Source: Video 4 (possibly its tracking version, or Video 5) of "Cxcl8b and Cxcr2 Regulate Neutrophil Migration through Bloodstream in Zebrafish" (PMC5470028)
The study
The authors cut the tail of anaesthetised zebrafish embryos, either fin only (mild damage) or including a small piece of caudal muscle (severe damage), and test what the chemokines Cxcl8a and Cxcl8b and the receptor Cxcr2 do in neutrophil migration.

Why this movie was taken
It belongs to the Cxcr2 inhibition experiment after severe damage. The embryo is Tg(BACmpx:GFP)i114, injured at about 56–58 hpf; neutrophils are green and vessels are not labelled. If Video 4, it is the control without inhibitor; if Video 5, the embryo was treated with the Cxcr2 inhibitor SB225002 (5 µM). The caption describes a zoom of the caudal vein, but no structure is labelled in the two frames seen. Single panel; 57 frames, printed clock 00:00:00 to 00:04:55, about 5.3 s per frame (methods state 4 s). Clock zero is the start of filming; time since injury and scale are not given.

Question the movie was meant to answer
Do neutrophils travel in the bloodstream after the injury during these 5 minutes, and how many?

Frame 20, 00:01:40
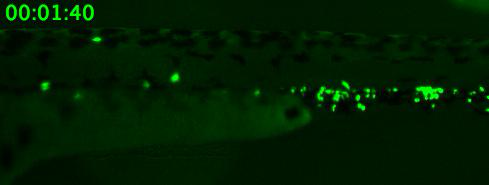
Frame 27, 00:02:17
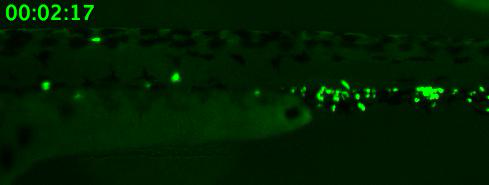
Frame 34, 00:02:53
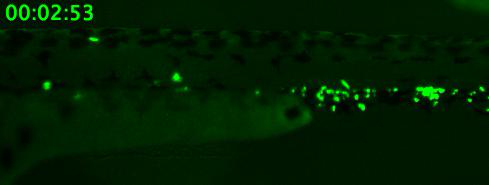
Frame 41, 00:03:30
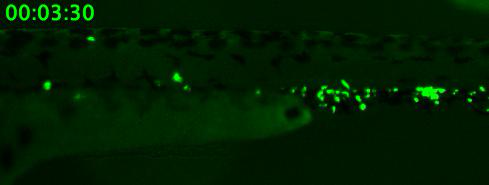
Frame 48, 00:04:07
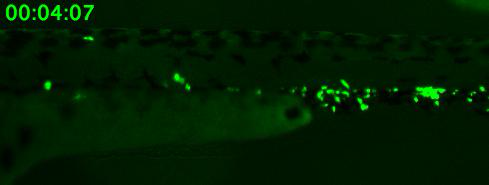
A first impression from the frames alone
Travelling neutrophils cross the arterial and intersegmental loop within one or two frames, then slow sharply on entering the cardinal vein. Seen: near 79-84, 152-158 and at 242 s, an aorta-to-dorsal-vessel-to-descent path is covered in one or two frames, yet the signal then steps headward only a few cell lengths per frame and takes about 40 s to reach the most headward resident. Known: leukocytes roll more readily on venous endothelium than in arteries, and wider veins carry slower blood. Inference: a drop of about tenfold that begins at entry to the vein and recurs in each passage fits rolling or repeated wall contact. General sluggish circulation should slow the arterial leg too. This would make the trunk vein, far from the wound, an adhesive surface for circulating neutrophils.

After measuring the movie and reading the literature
Circulating neutrophils race through arteries, drift through veins
In one wounded zebrafish embryo, white blood cells crossed the aorta and side vessels within one or two frames and then drifted slowly along the trunk vein (three cells seen doing both), but the movie cannot tell whether they touched the vein wall or were simply carried by slower blood.

The film cannot decide the mechanism: it shows no red cells, no vessel wall and no scale, and no uninjured embryo was available. What follows is about speed, in one embryo.

The contrast itself is real. With resident cells subtracted, five of five cells drift headward along the presumed posterior cardinal vein at 22-41 pixels per frame, or 4-8 pixels per second. The authors' arrows give the same speed for the two passages read. Three of the five are seen arriving by the arterial route. In the clearest, the aorta is empty in frame 46, frame 47 holds an aortic streak, a rising vessel and a descending vessel, and in frame 48 the cell is in the vein. If this is one cell, it moved at least fourteen times faster than it later did in the vein. The second passage spends two frames on a similar path, about eightfold by hand estimate, and the third less. Sampling cannot fake the slow leg, because exposures are long and fast cells smear.

The description needs narrowing. Two passages have no arterial leg. One is already slow in the descending vessel, before the vein. A cell returning from the tail is slow before it reaches the trunk. The other three embryos do not resolve the contrast; one cell in the Cxcr2-inhibited embryo repeats the slow trunk leg, and the two morphants were tracked mostly in the tail plexus.

Does it mean adhesion? For passive carriage: all passages lie within twofold whatever their origin, none stops for a whole frame, and the inhibited cell is alike. For wall contact: aorta and vein should carry about the same flow at one position, so fourteenfold exceeds the few-fold ratio expected from vein width; steps are uneven, alternating in one cell; and the rough absolute speed, 7-15 micrometres per second on an assumed somite length, would suit rolling. Published red-cell speeds in the tail plexus reach about 60 micrometres per second, in another vessel and without injury. I put carriage by slow venous blood at 60% and rolling at 28%.

The source paper counts these passages (Fig. 4c) but reports no speeds and does not discuss the trunk vein wall. Fast arteries and slow veins are textbook knowledge; searches found no comparison of neutrophil and red-cell speed in this vein. The deciding test is red cells and neutrophils filmed together, fast, with vessels labelled.

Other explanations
1. Rolling or repeated wall contact in the trunk vein (about 28%). For: E's >=14x exceeds a plausible area ratio; ISV spacing ~40-57 px with an assumed 75-90 um somite gives ~1.6-1.9 um/px, so ~7-15 um/s, compatible with rolling; B's alternating steps; the inhibited embryo's cell nearly stands still in the tail plexus (f11), and one f6 cell lingers there. Against: no whole-frame stop in the trunk vein; all passages alike within twofold; no red-cell reference.
2. Mismatched cells (about 8%). For: 5.3 s gaps, doublets. Against: in 3 of 3 the vein blob appears at the foot of the lit descending vessel in the same or next frame, and the authors track C as one cell.
3. Aliasing or exposure artefact (about 2%). Against: compact blobs, nearly abutting streaks.
4. Crawling outside the lumen (about 2%). Against: 4-8 px/s is far above the drift of resident cells in the same kymograph.
Generally sluggish circulation under anaesthesia may set absolute speeds but does not by itself create the contrast.

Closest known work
Nearest opened: PMC5470028, the source: same cells, counted but not timed. What is left as new is only the speed contrast in 3 passages of one embryo.
PMC5054008 (opened by keyword): red cells in the caudal vein plexus, maximum model inlet speed 60 um/s. Same: slow venous flow in embryos. Differs: red cells, plexus; faster than my rough 7-15 um/s but another vessel and condition.
PMC8318303 (opened by keyword): red-cell speeds in caudal vein branches, 48-58.5 hpf. Same: venous speed depends on local geometry. Differs: no neutrophils.
PMC8453019 (opened by keyword): larvae lacking CD18 have more circulating neutrophils and fewer at wounds. Same: adhesion matters for circulating larval neutrophils. Differs: no trunk-vein speed in the passages seen.
PMC11632009 (opened by keyword, no match on flow speed).
Searches on zebrafish neutrophil rolling found no direct precedent among open abstracts; older closed papers may hold one.

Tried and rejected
- Pulse dots in aortic streaks as a heartbeat clock: frame 49 spacings of 9-11 px, but similar peaks in some control frames and no known heart rate; not used.
- Streak brightness as a speed gauge: pigment, depth and cell brightness vary; qualitative use only.
- Position-locked vein speed: D and E have similar step profiles, but were sampled at nearly the same positions, so hidden-cell bias is shared; not claimed.
- Control against inhibitor speed (32 against 39 px/frame): one embryo each, one inhibited cell; not claimed.
- Morphant movies as a repeat of the trunk-vein leg: mostly tail plexus, different clock and scale; downgraded.

